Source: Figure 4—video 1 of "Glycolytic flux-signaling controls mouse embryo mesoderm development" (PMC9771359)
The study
The authors ask how glycolytic flux affects patterning of the presomitic mesoderm (PSM), the tissue that is periodically segmented into somites. They culture PSM explants from E10.5 mouse embryos and change glycolysis with the medium or genetically.

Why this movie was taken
It compares the segmentation clock, a molecular oscillator with a period of about 2 h in mouse, in two genotypes. Left panel: control explant. Right panel: explant with mesoderm-specific overexpression (T-Cre) of cytoPFKFB3, a cytoplasmic mutant PFKFB3; this enzyme makes fructose 2,6-bisphosphate, an allosteric activator of phosphofructokinase. The medium appears to be 10 mM glucose (from the text, not the video caption). The greyscale signal is LuVeLu, a fluorescent reporter of Notch signalling activity. Printed clock 0 to 840 min; about 10 min per distinct frame (inferred from the frame count). Some file frames are repeats. Scale bars 100 µm. The labels do not mark the anterior or posterior end.

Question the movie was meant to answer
How does the reporter signal behave over time and along the tissue in each explant, and do the two genotypes differ?

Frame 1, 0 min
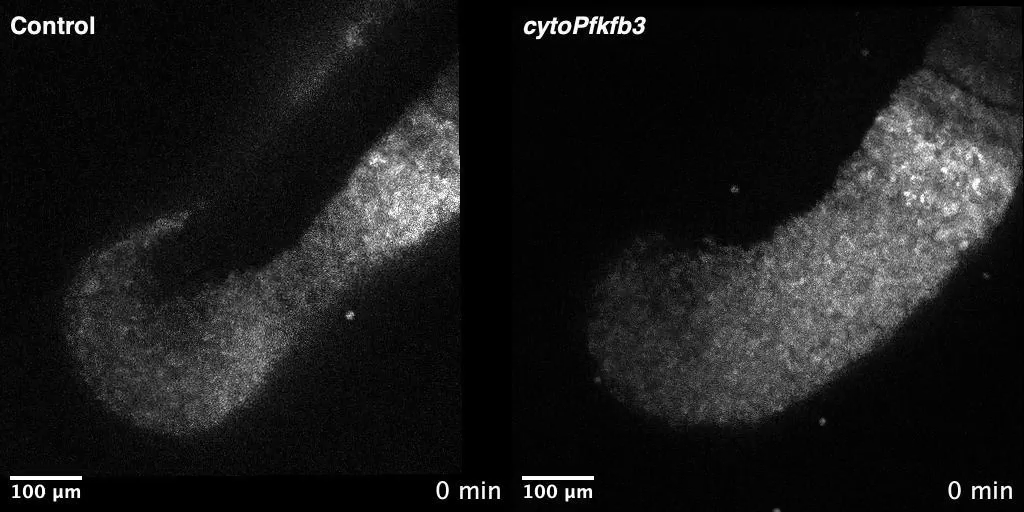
The presomitic mesoderm (PSM) is unsegmented tissue that is supplied with cells from the tailbud and releases somites at its anterior end. Its cells carry coupled oscillators in which Notch targets such as Lfng switch on and then repress their own pathway. In mouse, cells nearer the anterior lag in phase, so activity sweeps from tailbud to anterior PSM about every 2 h, then slows and arrests where the next somite forms. LuVeLu reads this out through an Lfng promoter fragment driving an unstable Venus, so its signal can fall between cycles. Glycolysis is known to be highest posteriorly. By activating phosphofructokinase, cytoPFKFB3 should raise flux throughout the mesoderm, testing whether the clock and segmentation depend on it.

The rounded free ends are probably the tailbuds. In the control, Notch activity is strongest in a block of presumably anterior PSM, with weaker reporter in the narrow tissue behind it and in the tailbud. The cytoPFKFB3 explant also peaks anteriorly, in patchy cells beside a cleft that may be a somite boundary, but its reporter extends through the mid-PSM and fades toward the tip. Both tissues therefore start with patterned Notch activity. The difference could be just clock phase, and one frame cannot show whether either oscillates.

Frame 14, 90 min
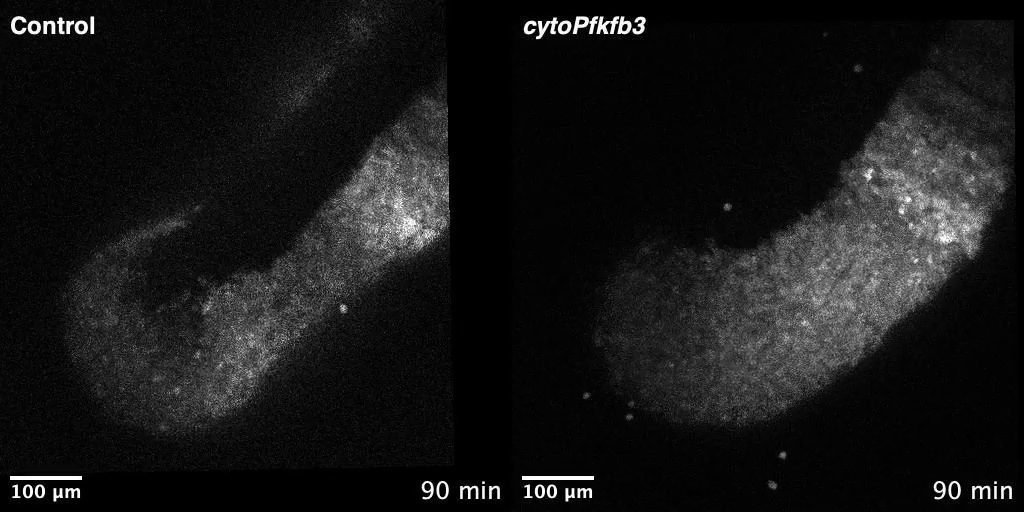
The control clock is advancing: within 90 min, Notch activity falls in the tailbud while its zone shifts forward into the narrow mid-PSM, nearly closing the dim gap behind the anterior block. Local gain beside local loss fits a phase wave, in which successive cells switch on Lfng while those behind repress it and unstable Venus decays; bleaching alone would not brighten the neck.

In the cytoPFKFB3 explant, the broad anterior domain resolves into a narrower stripe along its posterior side as cells nearer the cleft lose reporter. Anterior cells can therefore still turn the signal down, perhaps as Notch becomes restricted within a prospective somite. Behind the stripe, however, mid-PSM reporter stays broad and dims slightly, with no clear travelling front. Excess flux may be weakening or desynchronising the oscillators, or slowing them, but 90 min is less than one normal cycle, so arrest cannot yet be claimed.

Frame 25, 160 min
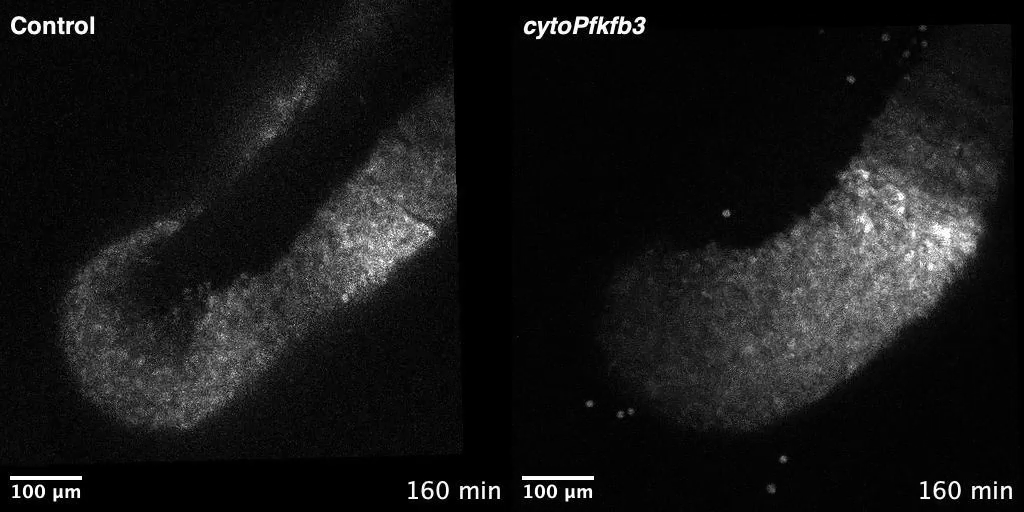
The control clock appears to be entering another cycle. Tailbud cells regain reporter after their earlier low, while activity that had filled the mid-PSM collects into an anterior band. A cleft sharpens at this band's anterior edge and cells beyond it lose signal, so a somite boundary is probably forming where the wave slows. This rise and fall at opposite ends is what phase-shifted oscillators should produce.

In the cytoPFKFB3 explant, Notch activity also builds up anteriorly. Cells behind the stripe recover from a dip near 60 min: reporter in the mid-PSM peaks near 120 min, while cells nearer the front, up by about half since 60 min, are still brightening at 160 min. That order suggests a slow wave moving forward, unlike the first 90 min. Tissue ahead darkens to a sharp border, without a clear new cleft there, and the posterior PSM and tailbud dim steadily. Without tailbud recovery, slowed or damped cycling is plausible, but a different starting phase remains possible.

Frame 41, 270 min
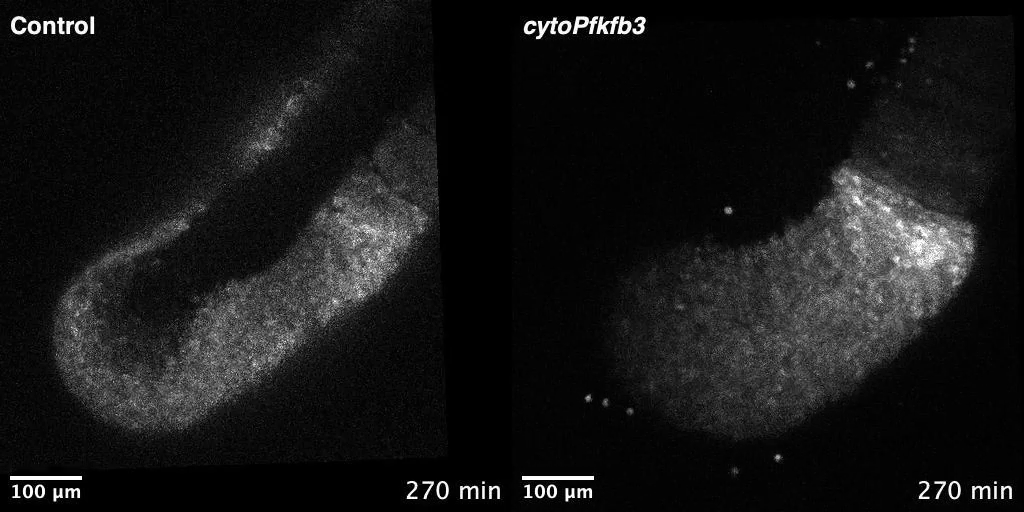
The control clock completes roughly another cycle. Tailbud reporter dips near 210 min while the domain ahead of it strengthens; that activity then moves forward, refilling the dim mid-PSM behind the anterior band by 240–270 min as the tailbud recovers. The interval between tailbud lows, about 90 to 210 min, is close to the normal mouse period. The earlier anterior band stays near the cleft, as expected where waves slow and arrest, so new waves arise while the front of the tissue segments.

In the cytoPFKFB3 explant, the first slow wave reaches the front: its anterior stripe keeps brightening until about 240 min and then holds, long after the mid-PSM behind it has peaked and begun to fade. Cells ahead of the stripe lose reporter. A fine dark line appears just inside the border, and a faint partial one within the dimmed tissue ahead, possibly incipient or incomplete boundaries. The tailbud and posterior PSM stop dimming near 200 min and gain slightly, the only sign of another cycle. A starting-phase difference alone now explains this poorly; slowed, damped or poorly synchronised oscillators fit better. Averaged tissue signal cannot show whether individual cells still cycle.

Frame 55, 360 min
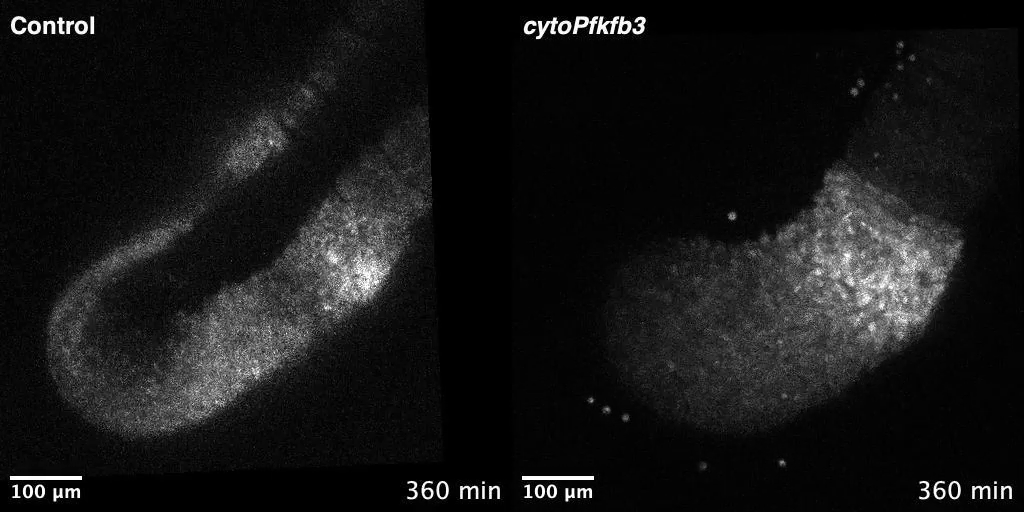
The control tissue keeps coupling the clock to segmentation. A new band of Notch activity builds up just posterior to the one seen at 270 min, which dims ahead of it as a cleft becomes visible along its anterior part. Behind the band, reporter strengthens in the mid-PSM as the outer tailbud dims, so another wave is probably moving forward. The narrower limb, probably the opposite PSM, also forms a compact stripe with segmented blocks ahead of it.

In the cytoPFKFB3 explant, Notch activity rises a second time, in more posterior tissue. From about 260 min, cells behind the old stripe gain reporter, by roughly 40–70% at 360 min, making a broad, patchy domain, while cells at its anterior border fade. A small posterior gain, about 14% above the 200 min low, crests near 310–330 min, slightly ahead of this rise. A weak, slow cycle, about 240 min after the mid-PSM high near 120 min, could explain this; so could cells entering a Notch-high anterior state as the maturation front retreats. Bright cells beside dim ones suggest poor local synchrony, and the possible incipient boundary has not opened into a clear cleft.

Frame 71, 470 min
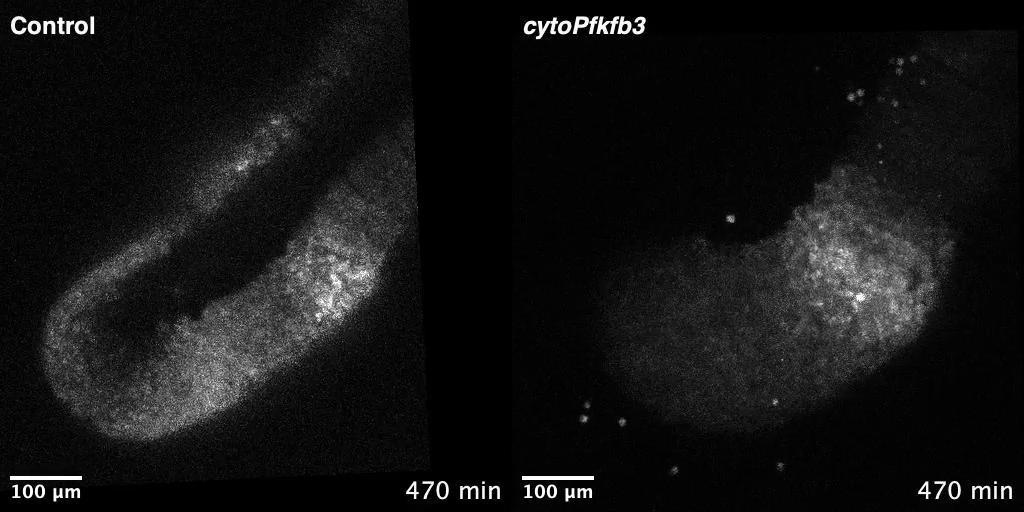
The control PSM still renews Notch activity behind its arrested band. Reporter fills the mid-PSM around 390–430 min, then is again relatively strong near the tailbud bend by 470 min, about 140 min after a similar pattern. That is somewhat longer than the 2 h usually quoted for mouse, and the waves still travel in order from tailbud to front. The anterior band shrinks to patchy bright cells as tissue ahead dims. In the opposite limb, reporter extends posteriorly while the old stripe fades from its anterior side, as expected when the next segment is being specified.

In the cytoPFKFB3 explant, the second rise in Notch activity crests near 370–390 min and then declines, first at the anterior border, so its brightest cells become confined to a smaller, more posterior cluster. The mid-PSM and tailbud dim together with it, and no new pulse follows within 110 min. A slow and weakening cycle therefore fits better than a phase offset, though declining health could add to the fading. The incipient boundary suggested earlier now looks doubtful: the border blurs without separating.

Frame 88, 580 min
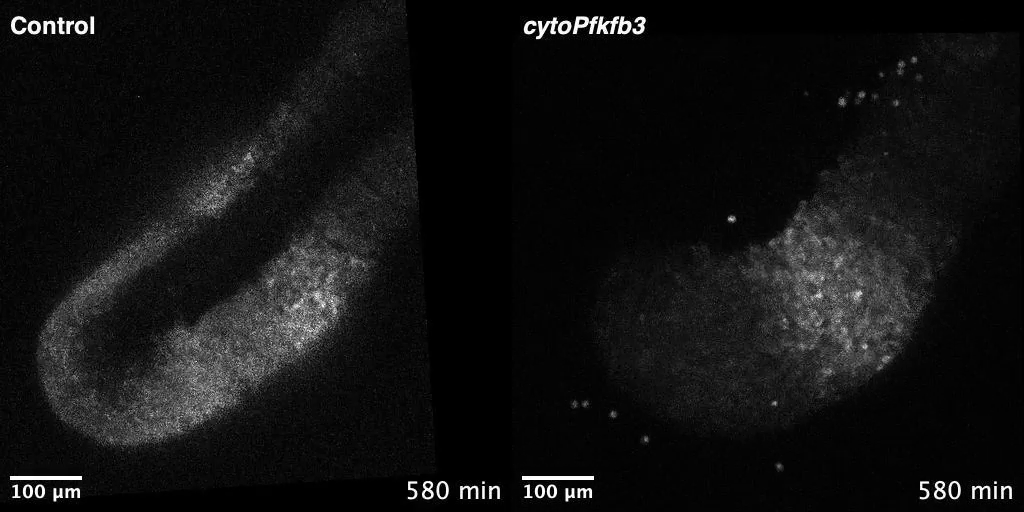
The control clock delivers another wave to the anterior PSM. Around 490–520 min a dim gap separates the mid-PSM reporter from the anterior band. By 540–560 min reporter has spread forward to fill that gap, and by 580 min the strongest Notch activity is on the band's posterior side. Cells farther anterior dim behind a cleft-like line, so the determination front is probably moving posteriorly with each cycle. The opposite limb behaves similarly, its stripe re-forming more posteriorly. The mid-PSM still falls by some 15–20% between crest and trough, so the waves there have not weakened since the start.

In the cytoPFKFB3 explant, the Notch domain shifts posteriorly again. Its anterior cells fade while cells along its posterior and outer sides gain speckled reporter, a rise of about 10% that crests near 580–600 min, some 220–240 min after the previous crest. That local gain argues against simple bleaching or decline, but the posterior PSM and tailbud keep dimming, so no visible wave feeds it. A third, weaker turn of a slow clock fits; so does a retreating maturation front. A faint curved line reappears near the anterior border around 490–540 min but opens no clear cleft, so segmentation probably remains impaired.

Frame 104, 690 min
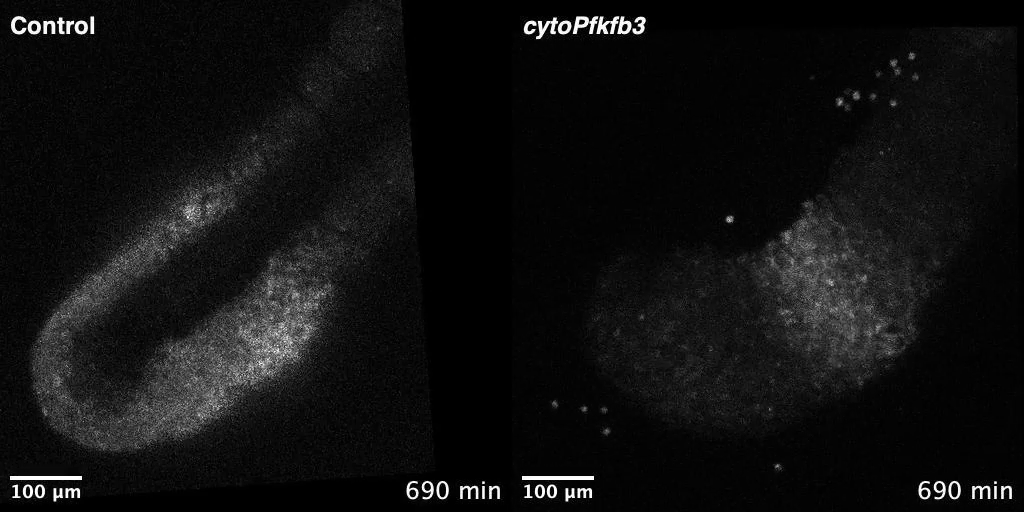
The control clock brings another wave to the determination front. Notch activity is strong behind a dim gap at 600-630 min, then spreads forward, closing the gap by 670-690 min, about 140 min after the previous closure. The old band weakens from its anterior side behind a cleft that is clearest around 610-670 min, while the strongest reporter shifts posteriorly. The opposite limb closes a similar gap, with segmented blocks ahead of its stripe, so both sides still couple waves to segmentation.

In the cytoPFKFB3 explant, the latest rise in Notch activity subsides with little further retreat: the domain fades by roughly a fifth on both its anterior and posterior sides and its border hardly moves, without an arriving wave or a clear new cleft. Meanwhile scattered tailbud and posterior PSM cells become slightly brighter from about 650 min. If not a focus change, this speckle may mean that individual cells still activate Notch out of step. That would favour lost synchrony over uniformly silent oscillators, but single-cell traces would be needed to tell.

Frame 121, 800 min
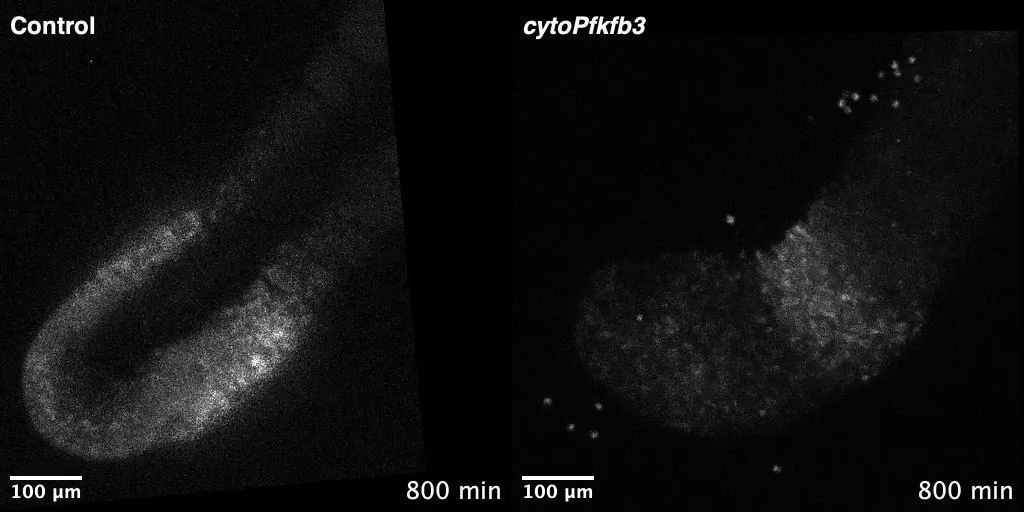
The control clock delivers one more wave to the determination front. Reporter builds up in the mid-PSM by 730-760 min, behind a dimmer zone and a compact anterior band. It then spreads forward to join that band by about 800 min, again somewhat more than two hours after the previous closure. Meanwhile a cleft-like line sharpens ahead of the band from about 750 min and cells beyond it dim, probably as the next somite boundary is set. In the opposite limb, Notch activity also fills forward and ends at an abrupt anterior border.

In the cytoPFKFB3 explant, anterior cells keep losing reporter and the domain contracts slightly, chiefly on its outer side, without a wave reaching it or a clear cleft opening. Speckle in the tailbud and posterior PSM grows gradually, and individual bright spots persist for tens of minutes, making brief focus drift a less likely explanation for what I noted at 690 min. Scattered cells probably still activate Notch, and the posterior average is rising slowly with them. Whether each one oscillates or just varies in level remains unresolved, and late partial recovery is possible.

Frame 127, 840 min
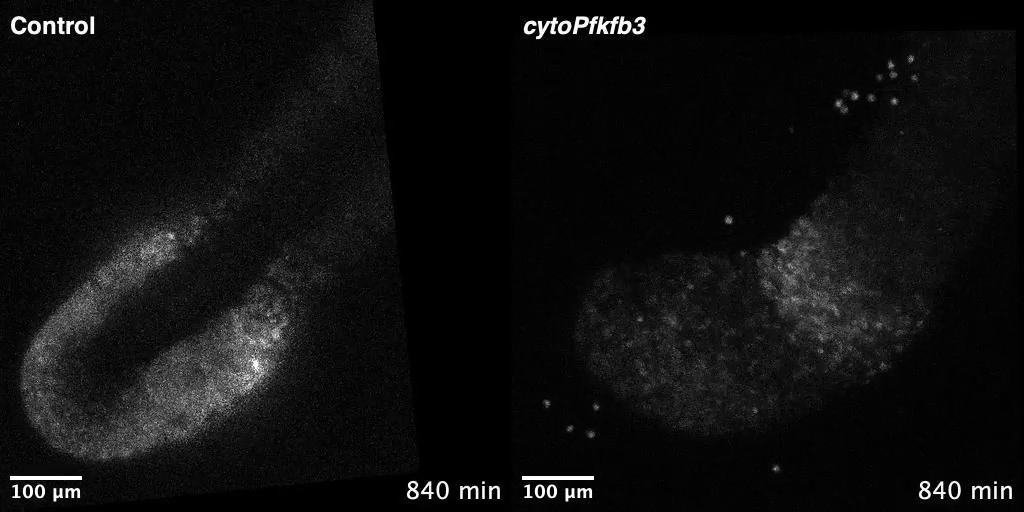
The control PSM converts its latest wave into segment structure. In the opposite limb, a small block at the front of the Notch domain becomes set off by a dark gap by 820 min, then dims while cells just behind the gap stay bright; this is probably a new somite boundary. In the wider limb, the cleft ahead of the band stays distinct as its anterior cells lose reporter. Reporter crests just behind the band near 820 min while the tailbud is at another high, so the next wave is only starting.

In the cytoPFKFB3 explant, the Notch domain fades along its anterior and outer sides and contracts toward the inner edge, with no incoming wave or cleft. Posterior cells remain speckled and their average keeps rising slowly, without a moving front.

Over 14 h, the control shows repeated waves about 140 min apart, whereas the cytoPFKFB3 domain retreats in steps, with only weak rises about 240 min apart. High flux therefore probably slows and weakens coordinated clock activity and impairs segmentation while sparing Notch activity itself. One explant per genotype cannot separate damped cells from desynchronised ones.

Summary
In the PSM, coupled cells cycle Notch targets on and off. Phase lag makes activity sweep from tailbud to anterior PSM, where it slows and arrests as the next somite is specified. The control explant does this throughout. Tailbud reporter falls by 90 min and recovers by 160 min. Later waves repeatedly fill the dim gap behind the anterior band, near 240, 390, 540, 680 and 800–820 min, about 140 min apart. Clefts sharpen ahead of the band as it re-forms more posteriorly, so clock and segmentation probably stay coupled.

The cytoPFKFB3 explant starts with a broad graded Notch pattern. Reporter then rises only three times in its mid-to-anterior PSM, cresting near 120, 370 and 600 min. The first rise moves slowly forward to the front by about 240 min; the later two appear successively farther back, so the domain retreats in steps. No clear new cleft opens, although a faint partial line appears near 200 min. The tailbud and posterior PSM dim, apart from a small gain at 200–330 min and a speckled rise from about 650 min.

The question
The movie answers this clearly for tissue-level dynamics but only partly for mechanism. The control shows recurrent Notch waves roughly every 130–145 min, with tailbud activity leading the anterior PSM. The cytoPFKFB3 explant shows weak rises about 240 min apart, the last only about 10%, and its posterior tissue lacks the control's regular cycle, so the genotypes differ by more than starting phase. Clear new clefts also recur only in the control. Excess glycolytic flux probably slows and weakens coordinated oscillation; in milder conditions (2 mM glucose) cytoPFKFB3 is known to lengthen the clock period by about 20% (PMC12448123). Damped and desynchronised cells look alike here, and the rises could instead reflect cells maturing into a Notch-high state. One explant per genotype, and no flux measurement, limit the causal claim.

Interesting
1. Neighbouring posterior cytoPFKFB3 cells differ in reporter late on, while the posterior average rises by about 30% from 640 to 840 min. They may be cycling out of step, or varying without cycling, or recovering. Confidence that speckle increases is high; that it reflects oscillation, low. Single-cell tracking with a nuclear marker, or dissociated-cell imaging, would test this.

2. The front of the Notch domain comes closer to the tail tip by a broadly similar distance in both explants, roughly 220 µm in the control and 185 µm with cytoPFKFB3. The control front keeps moving, whereas the cytoPFKFB3 front covers most of its distance before 350 min, then little more. The maturation front may therefore stall as the clock weakens, or tissue growth may alter the distance. Confidence is low to moderate. Mesp2, Tbx6 and FGF/Wnt readouts over time, with tracked cells as landmarks, would test it.

3. The late cytoPFKFB3 domain fades first along its outer side, leaving an oblique border (690-840 min): the outer edge retreats by about 20 µm while the inner edge hardly moves. Maturation may differ across the tissue's width, or curvature and focal depth may create the slant. Confidence is low. Volumetric imaging of several explants, with staining for maturation markers, would distinguish these.

